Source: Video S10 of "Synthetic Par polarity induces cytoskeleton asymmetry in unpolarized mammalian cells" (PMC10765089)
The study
The authors use designed two-component protein arrays to cluster a chosen protein at the cortex of normally unpolarized mouse NIH/3T3 fibroblasts. The arrays gather into a cortical cap when cells round up. The authors use this to test what subunits of the Par polarity complex (Par3, Par6, aPKC) do during division.

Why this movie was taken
It belongs to a series comparing caps of different proteins in dividing cells. Here the target is GFP-aPKC-dead, a kinase-dead mutant (K274W); the cells' own aPKC is still present. Arrays were assembled from outside on living cells, which were stalled in mitosis with nocodazole, released and imaged live at 37 °C by spinning disk confocal; frames are probably maximum projections. Single panel: GFP signal (arrays and GFP-aPKC-dead) in a black-red-white colour scale. The white line appears to be a drawn cell outline; an arrow labels the synthetic cap. The microtubule marker in these cells is not evident in the frames seen. Frame interval and scale bar length are not stated; some frames are repeated, probably as pauses for labels.

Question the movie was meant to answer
When a cell carrying a kinase-dead aPKC cap divides, how is the division placed relative to the cap, and where does the cap signal go?

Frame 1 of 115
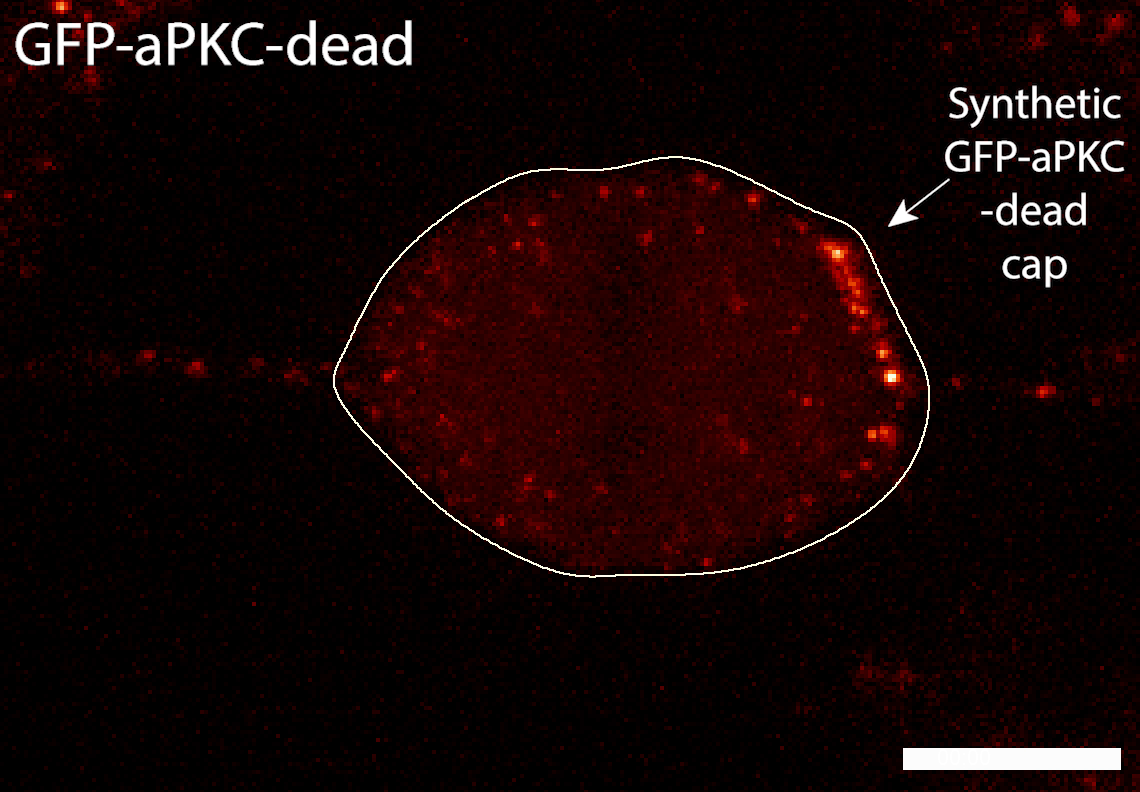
This NIH/3T3 fibroblast is most likely in metaphase and carries an artificial polarity domain: GFP-aPKC-dead is concentrated in a crescent of bright clusters along the cortex at one end, while the rest of the cell holds only scattered dim puncta and a faint diffuse pool. In naturally polarized cells, such as fly neuroblasts, aPKC acts with Par6 and Par3 at one cortical pole, phosphorylating substrates to exclude them from that domain, and the wider Par network helps orient the spindle and make division asymmetric. Fibroblasts normally lack such a pole, so arrays supply one by clustering, from outside, a transmembrane segment to which the target is tied inside (design in PMC7617542). With K274W, the cap cannot signal through its own kinase activity, but it might still recruit partners, including active endogenous aPKC.

The mitotic stage shows by exclusion: a straight band about a fifth dimmer than the surrounding diffuse GFP crosses the middle, probably chromosomes aligned on a metaphase plate seen edge-on. It lies at right angles to the long axis, so the spindle, although unseen, probably already points along that axis, within roughly 10 degrees of the cap's centre.

The cell is undivided and drawn out along this axis, and puncta trail beyond both tips, probably on retraction fibres left by rounding. In other adherent cells, retraction fibres themselves guide the spindle (PMC7614879), so this alignment does not by itself prove that the cap steered it. The test is where the furrow forms and which daughter inherits the clusters.

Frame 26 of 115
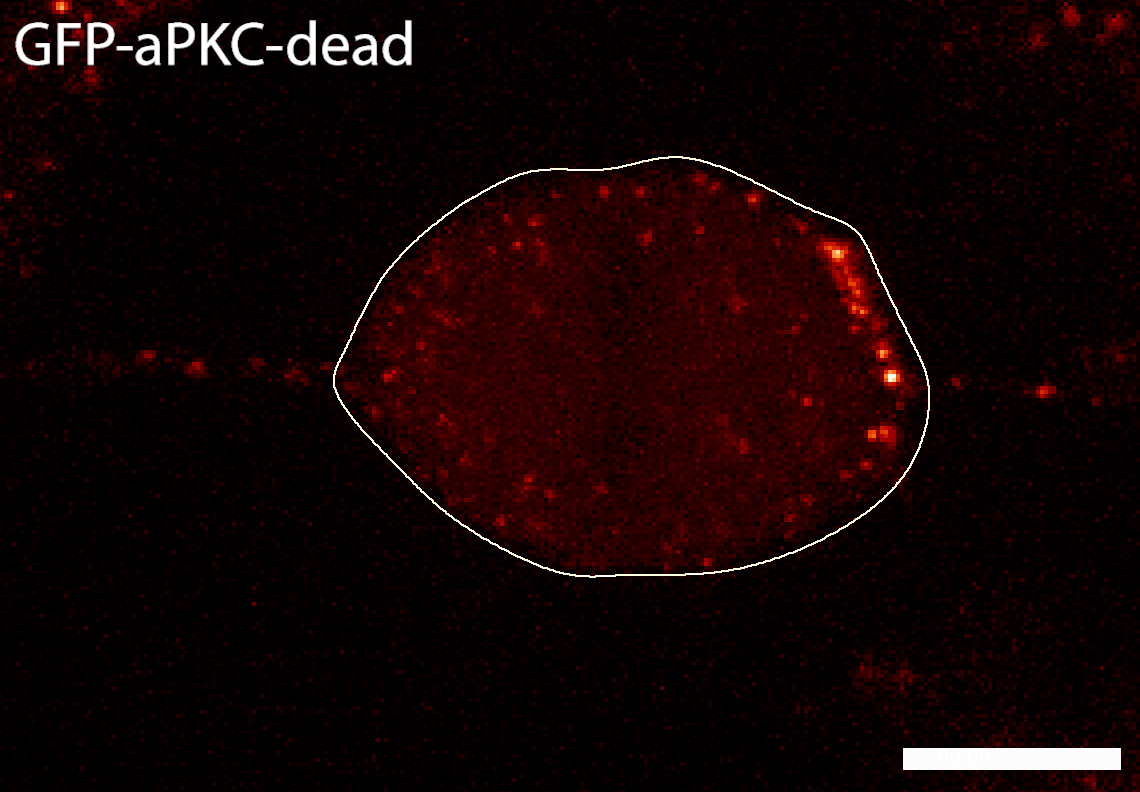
The cell has not moved on: it is still undivided, with the same GFP-aPKC-dead crescent at one end and no furrow. Every cluster, including the puncta along the presumed retraction fibres, sits exactly where it was, down to the pixel noise. Living cortex would show at least some jitter, so this is almost certainly the same moment held for the label. The stillness therefore cannot be read as a stable cap or a mitotic delay, and no biological time has been sampled yet.

The starting state remains useful as a reference. The cap is a row of separate clusters of unequal brightness rather than a continuous sheet, probably because individual arrays have gathered without fully merging. If the clusters are later split between daughters, or stay together in one, that can be judged against this arrangement.

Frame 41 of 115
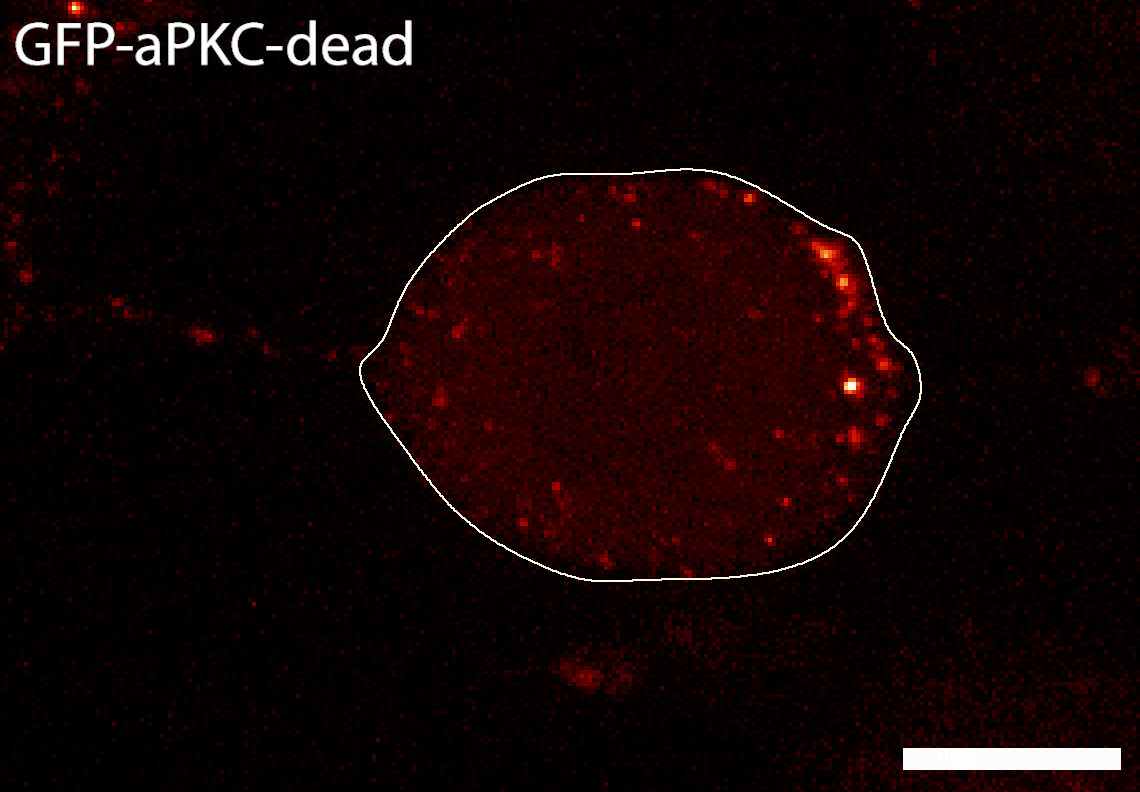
The cell is probably leaving metaphase. The chromosome-excluding band holds its place across the middle, about a fifth dimmer than the diffuse GFP around it, through two new moments, then fades in the latest one to a few shallow dim patches. That is what separating sister chromatids would do at anaphase onset, though a plate tilting out of edge-on view would also blur. While it lasts the band stays perpendicular to the long axis, so no spindle rotation toward the cap is seen; the alignment was already there.

The cell also shortens by about 6% along its long axis, mostly by drawing in the tip opposite the cap, while its width barely changes. Cortical actomyosin tension probably drives this. Clusters now shift between neighbouring moments, supporting the earlier reading that the opening was a held frame.

The GFP-aPKC-dead cap stays at the same end but loosens. Its brightest cluster leaves the edge row and moves inward, and the outlined margin beside it bulges into a small tip. The cluster most likely slid over the curved surface, since a projection would make that look like inward movement; internalisation is less likely because these arrays are designed to resist endocytosis (PMC7617542). The bulge could be a bleb or the base of a retraction fibre.

No furrow has formed. The cap has held its side up to the metaphase exit, with no evidence yet that it steers division.

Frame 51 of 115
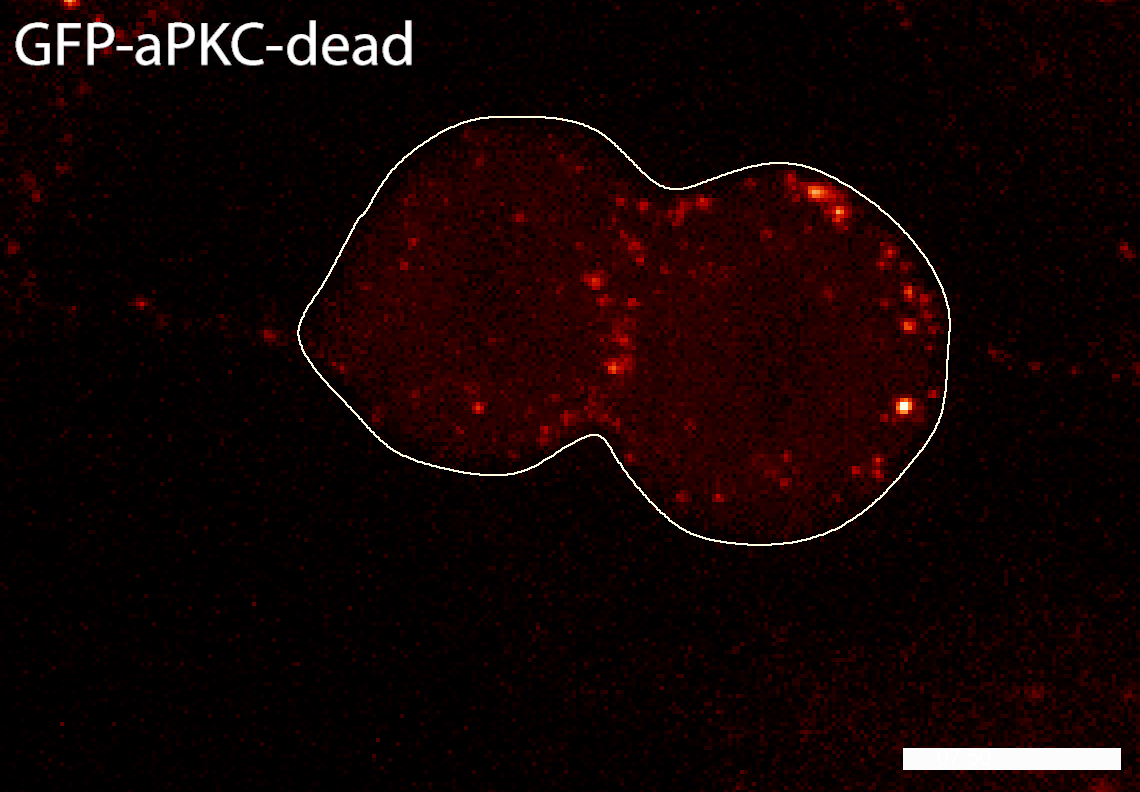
The cell has gone through anaphase into cytokinesis. Two dim patches of excluded GFP, probably the segregating chromosome sets, now sit on either side of the middle and move further apart as the cell lengthens and pinches between them, first as shallow notches and then as a clear furrow narrowing the waist to roughly two-thirds of the former width. The furrow forms where the chromosome band had stood, as expected if the anaphase spindle positions an actomyosin ring, although spindle and ring are both unlabelled. It cuts roughly across the long axis, slightly obliquely, so the GFP-aPKC-dead cap lies almost entirely in one future daughter. The two lobes differ in outlined area by only about a tenth. Because the retraction-fibre axis points the same way, and the chromosomes were aligned to it from the start, cap steering remains unproven.

GFP-aPKC-dead now also collects at the division plane. Clusters form a line across the waist while the side without the cap keeps few puncta. Cortical flow toward the ring probably swept surface arrays there; beads stuck to dividing Dictyostelium cells are carried to the furrow in this way (PMC6562445). Local recruitment is less likely but possible. The cap persists but spreads into separated clusters as its pole rounds out, and its brightest cluster stays polar.

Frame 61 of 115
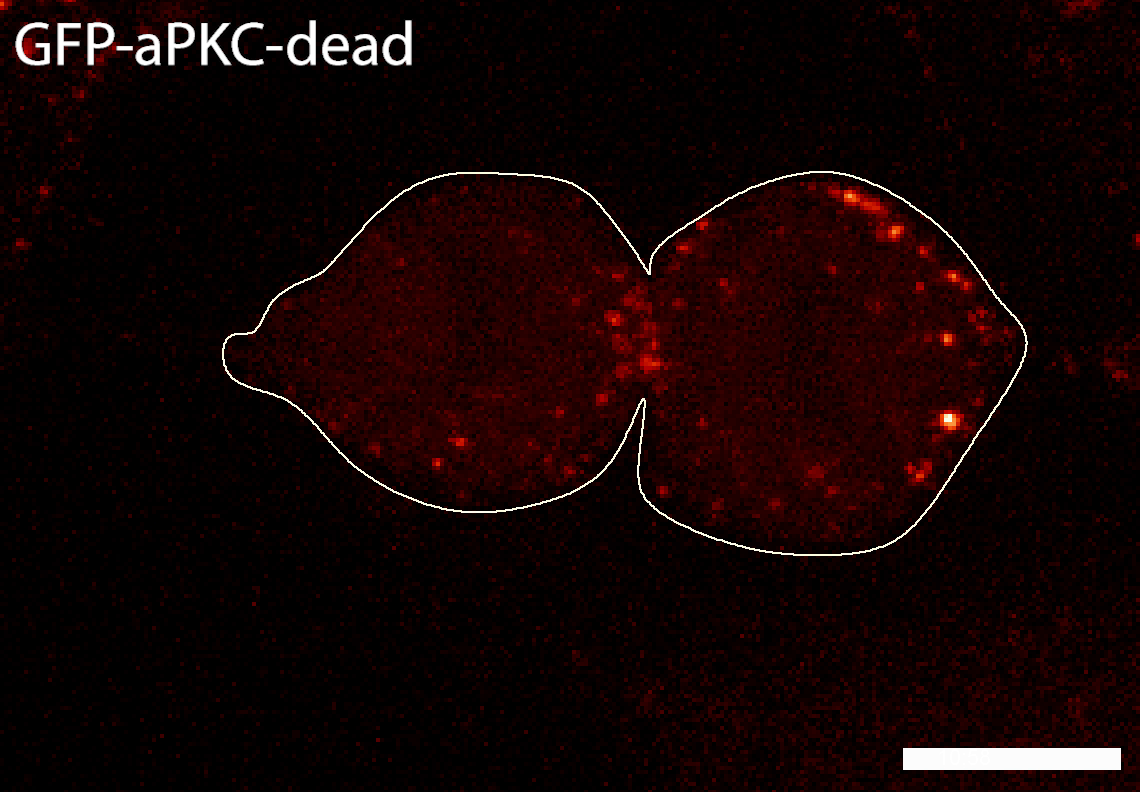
The contractile ring is closing fast, cutting the waist to about half its previous width while the daughters move apart. The initially oblique furrow is now nearly perpendicular to the long axis, as its two sides have ingressed into alignment. Both poles extend: the uncapped one into a blunt protrusion, the capped one into a point. Softer polar cortex or pull along retraction fibres could explain both, and because both poles do it, the cap need not be the cause.

GFP-aPKC-dead remains as two pools. The cap travels outward with its pole, brightest cluster included, and stays entirely in one daughter. The equatorial line is compacted into a tight group in the neck, as expected if the ring gathers surface arrays, though local recruitment is not excluded. Most of this group lies in the neck or just on its uncapped side, so its inheritance is undecided. The capped daughter looks slightly larger in outline, too small a difference to call asymmetric division from a projection.

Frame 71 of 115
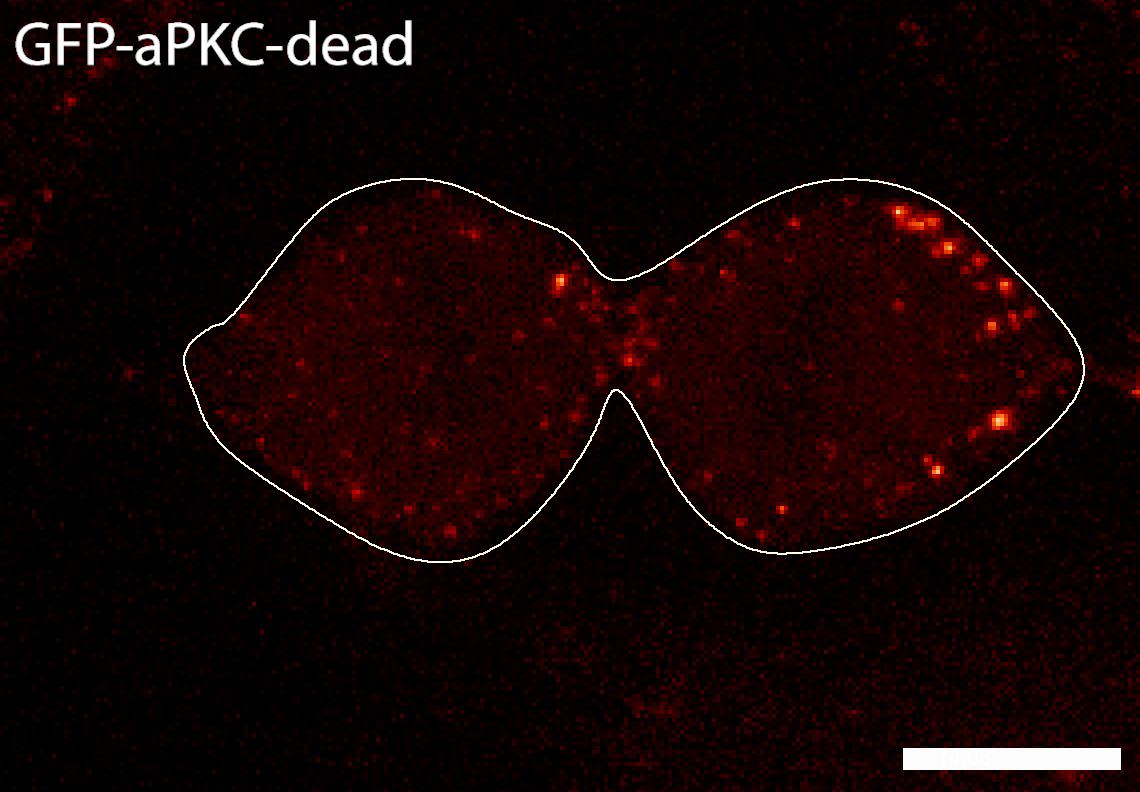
Cytokinesis is continuing, and the neck is probably still closing. The drawn outline tightens to about half its earlier width and then reopens nearly to where it was, its sharp notches becoming smoother curves, but the GFP signal in the neck does not widen with it: at the tightest outline, clusters lie outside the line, and afterwards the signal is no broader. The reopening is therefore most likely an uncertainty in the drawn margin rather than a relaxing ring. The cell meanwhile lengthens by roughly a tenth, mostly late, probably as the daughters pull apart and begin respreading. The uncapped pole's protrusion is absorbed, while the capped pole rounds and then sharpens again, so these pole shapes are transient.

The GFP-aPKC-dead cap stays wholly within its daughter as separate clusters at the pole. The compact neck group loosens and fades, with puncta on both sides and one bright cluster now just inside the uncapped daughter, perhaps released from the neck. This second pool thus seems to be shared. The uncapped daughter now looks as broad as its sister, weakening the earlier hint of unequal size.

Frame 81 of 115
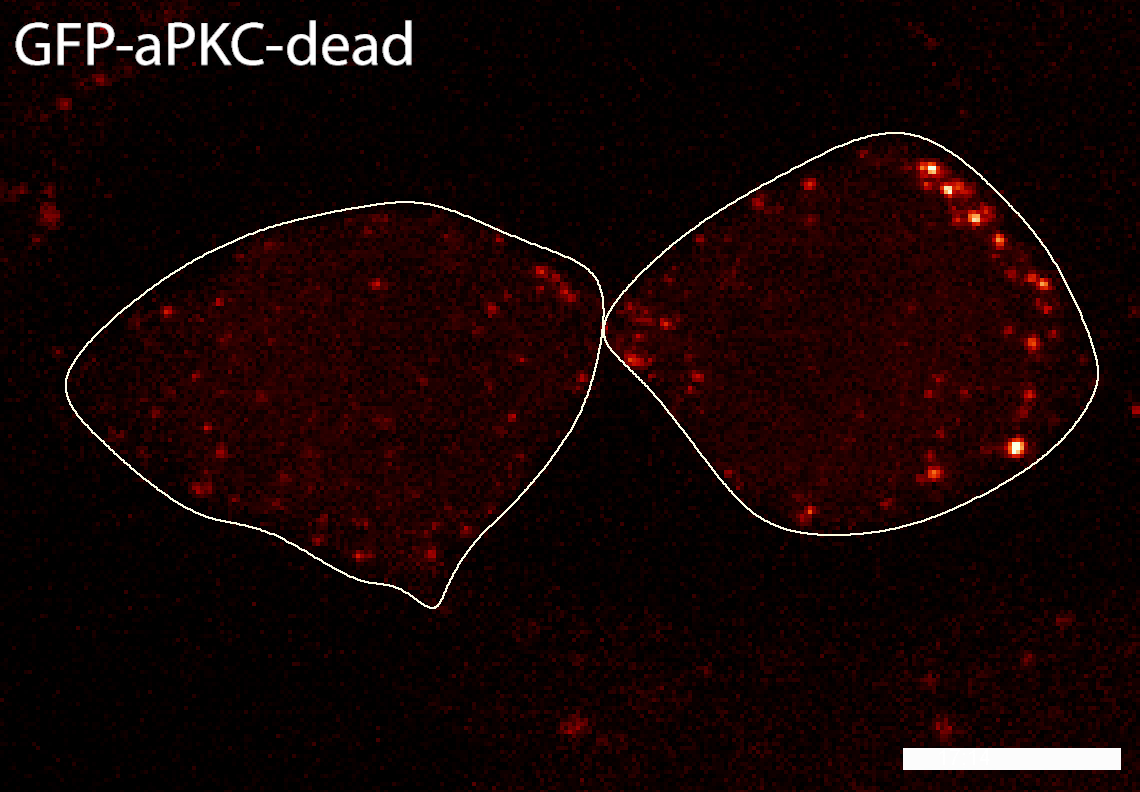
The cell has finished furrow ingression: the neck narrows by roughly a third, then closes to a point, leaving two daughters outlined separately but touching. This does not show abscission, because a thin midbody bridge, usual at this stage in other animal cells, would be unseen here. The steady closure makes the earlier apparent reopening more likely an uncertainty in the drawn margin.

The GFP-aPKC-dead cap has gone entirely to one daughter, still a crescent of distinct clusters at the pole away from the division site. The neck pool is divided: a loose group sits at the capped daughter's new end and a smaller streak at its sister's, so the share now leans toward the capped side.

The uncapped daughter first bulges irregularly, then lengthens by about a quarter and forms a pointed corner, probably blebbing and early respreading. Its capped sister stays compact and shifts off the original axis. One cell cannot tie this difference to the cap, and the outlines give no clear sign of unequal division.

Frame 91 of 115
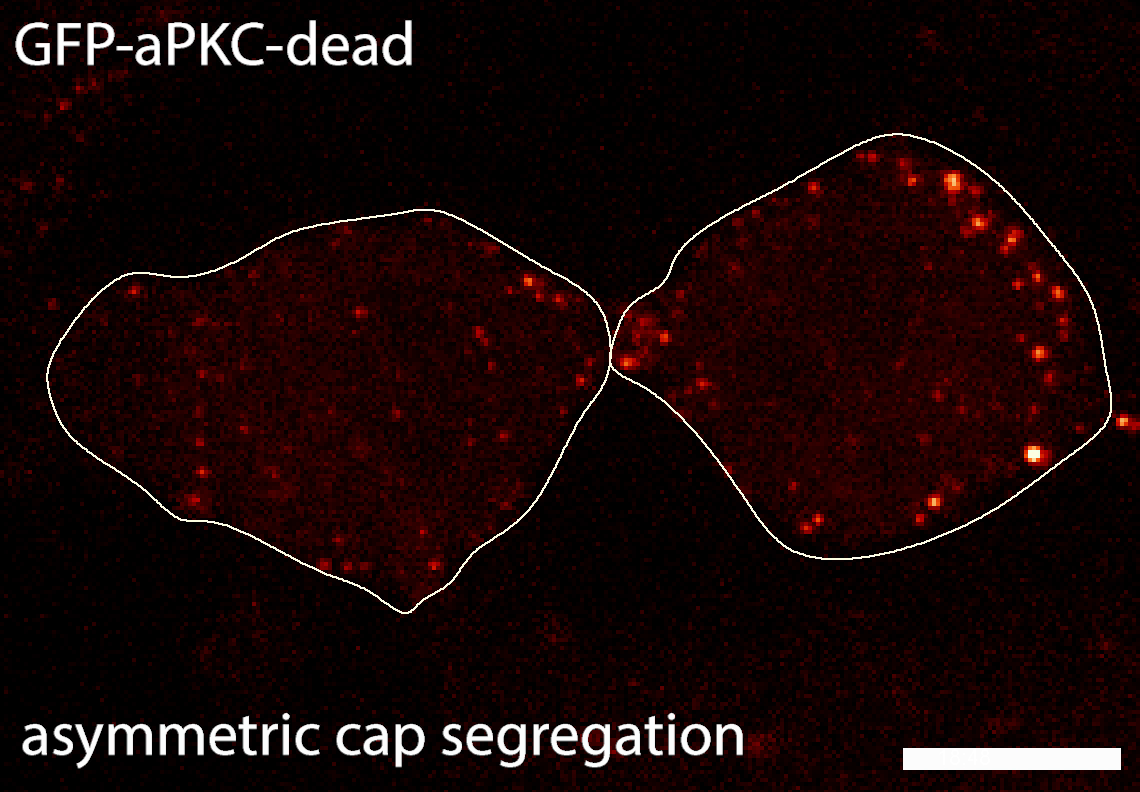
Cytokinetic furrowing is over and both daughters are now changing shape, while the GFP-aPKC-dead cap remains entirely in one of them. The uncapped daughter pushes a broad, rounded lobe from its far pole. Diffuse signal is faint there and a row of puncta lies across its base, as expected if a thin protrusion extended past the old cell body without carrying arrays along. It is probably early respreading, though a bleb could look similar.

The capped daughter narrows into a small nub at the division site that holds most of the neck clusters, consistent with a closing intercellular bridge; abscission remains unproven. Its cap loosens slightly into staggered clusters, and the cortex beneath points toward a bright punctum just outside, perhaps on a retraction fibre.

These changes come early; the later stillness is a held moment for the authors' label, "asymmetric cap segregation". The cap's own kinase activity was therefore not needed for one-sided inheritance here, but endogenous aPKC could have helped, and the pre-existing long axis still leaves cap steering undecided.

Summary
Extracellular arrays cluster GFP-aPKC-dead at the surface of a fibroblast that normally lacks polarity, giving the mitotic cell a crescent of clusters at one end. The opening is a held frame. A dim band excluding diffuse GFP, probably the metaphase plate, lies across the long axis through frame 36 and fades by frame 41, probably at anaphase onset. By frame 51 two dim chromosome masses have separated and a furrow forms where the band stood, probably driven by an unlabelled actomyosin ring. By frame 61 the waist is narrow and GFP-aPKC-dead forms two pools: the cap, carried outward with its pole, and a group in the neck, probably swept there by cortical flow. The neck group loosens by frame 71. By frame 81 the outlined neck closes to a point, though abscission is not shown. The cap lies wholly in one daughter, while both share the neck pool. By frame 91 the uncapped daughter extends a broad lobe, probably early respreading. The final label pause adds no biological time. The frame interval is unknown, so no rates can be given.

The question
The movie answers clearly for this cell's outcome but only partly for its cause. The presumed chromosome plate stands across the axis on which the cap sits, the cap's centre lying within roughly 10 degrees of that axis. The furrow follows the plate, leaving the cap at one pole (frames 51 and 61), and one daughter inherits the whole cap (frames 71 to 91). Neck clusters reach both daughters, so segregation of the cap is one-sided but that of all GFP-aPKC-dead is not. The daughters show no clear size difference.

The cap's own kinase activity was thus not required here, but endogenous aPKC was present. The same one-sided outcome appears in this study's single-cell movies of Par3, active aPKC, Par6, mInsc and LGN caps; none of these is an inert cap. The chromosomes were also aligned before live imaging began, in an already elongated cell with presumed retraction fibres, and no rotation toward the cap is seen. One such cell cannot show that the cap oriented division.

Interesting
1. *A second pool gathers at the furrow* (frames 51 to 71) while the cap stays polar. Flow may sweep scattered arrays inward while larger or better anchored clusters resist. Clusters also lie at the division site in the active aPKC movie, so this is probably not peculiar to the dead kinase. The two pools are clear; the mechanism is a guess. Tracking inert arrays of different sizes, with and without myosin inhibition, would separate flow from local recruitment.

2. *The cap, presumed fibres, chromosome plate and division share one axis.* Adhesion geometry might place both cap and spindle, making one-sided inheritance likely without cap signalling. The alignment is fairly clear; its meaning is uncertain. Placing caps off axis on micropatterns, with labelled microtubules followed from before alignment, and comparing aPKC-dead with an inert target, would test this.

3. *The uncapped daughter changes shape more after furrowing.* It makes a lobe almost free of arrays (frame 91) while its sister stays compact. Cap inheritance might delay respreading, or local adhesion may simply differ. Confidence is low from one cell. Longer imaging of many sister pairs with actin and membrane markers, including inert caps, would test it and distinguish a bleb from a lamella.

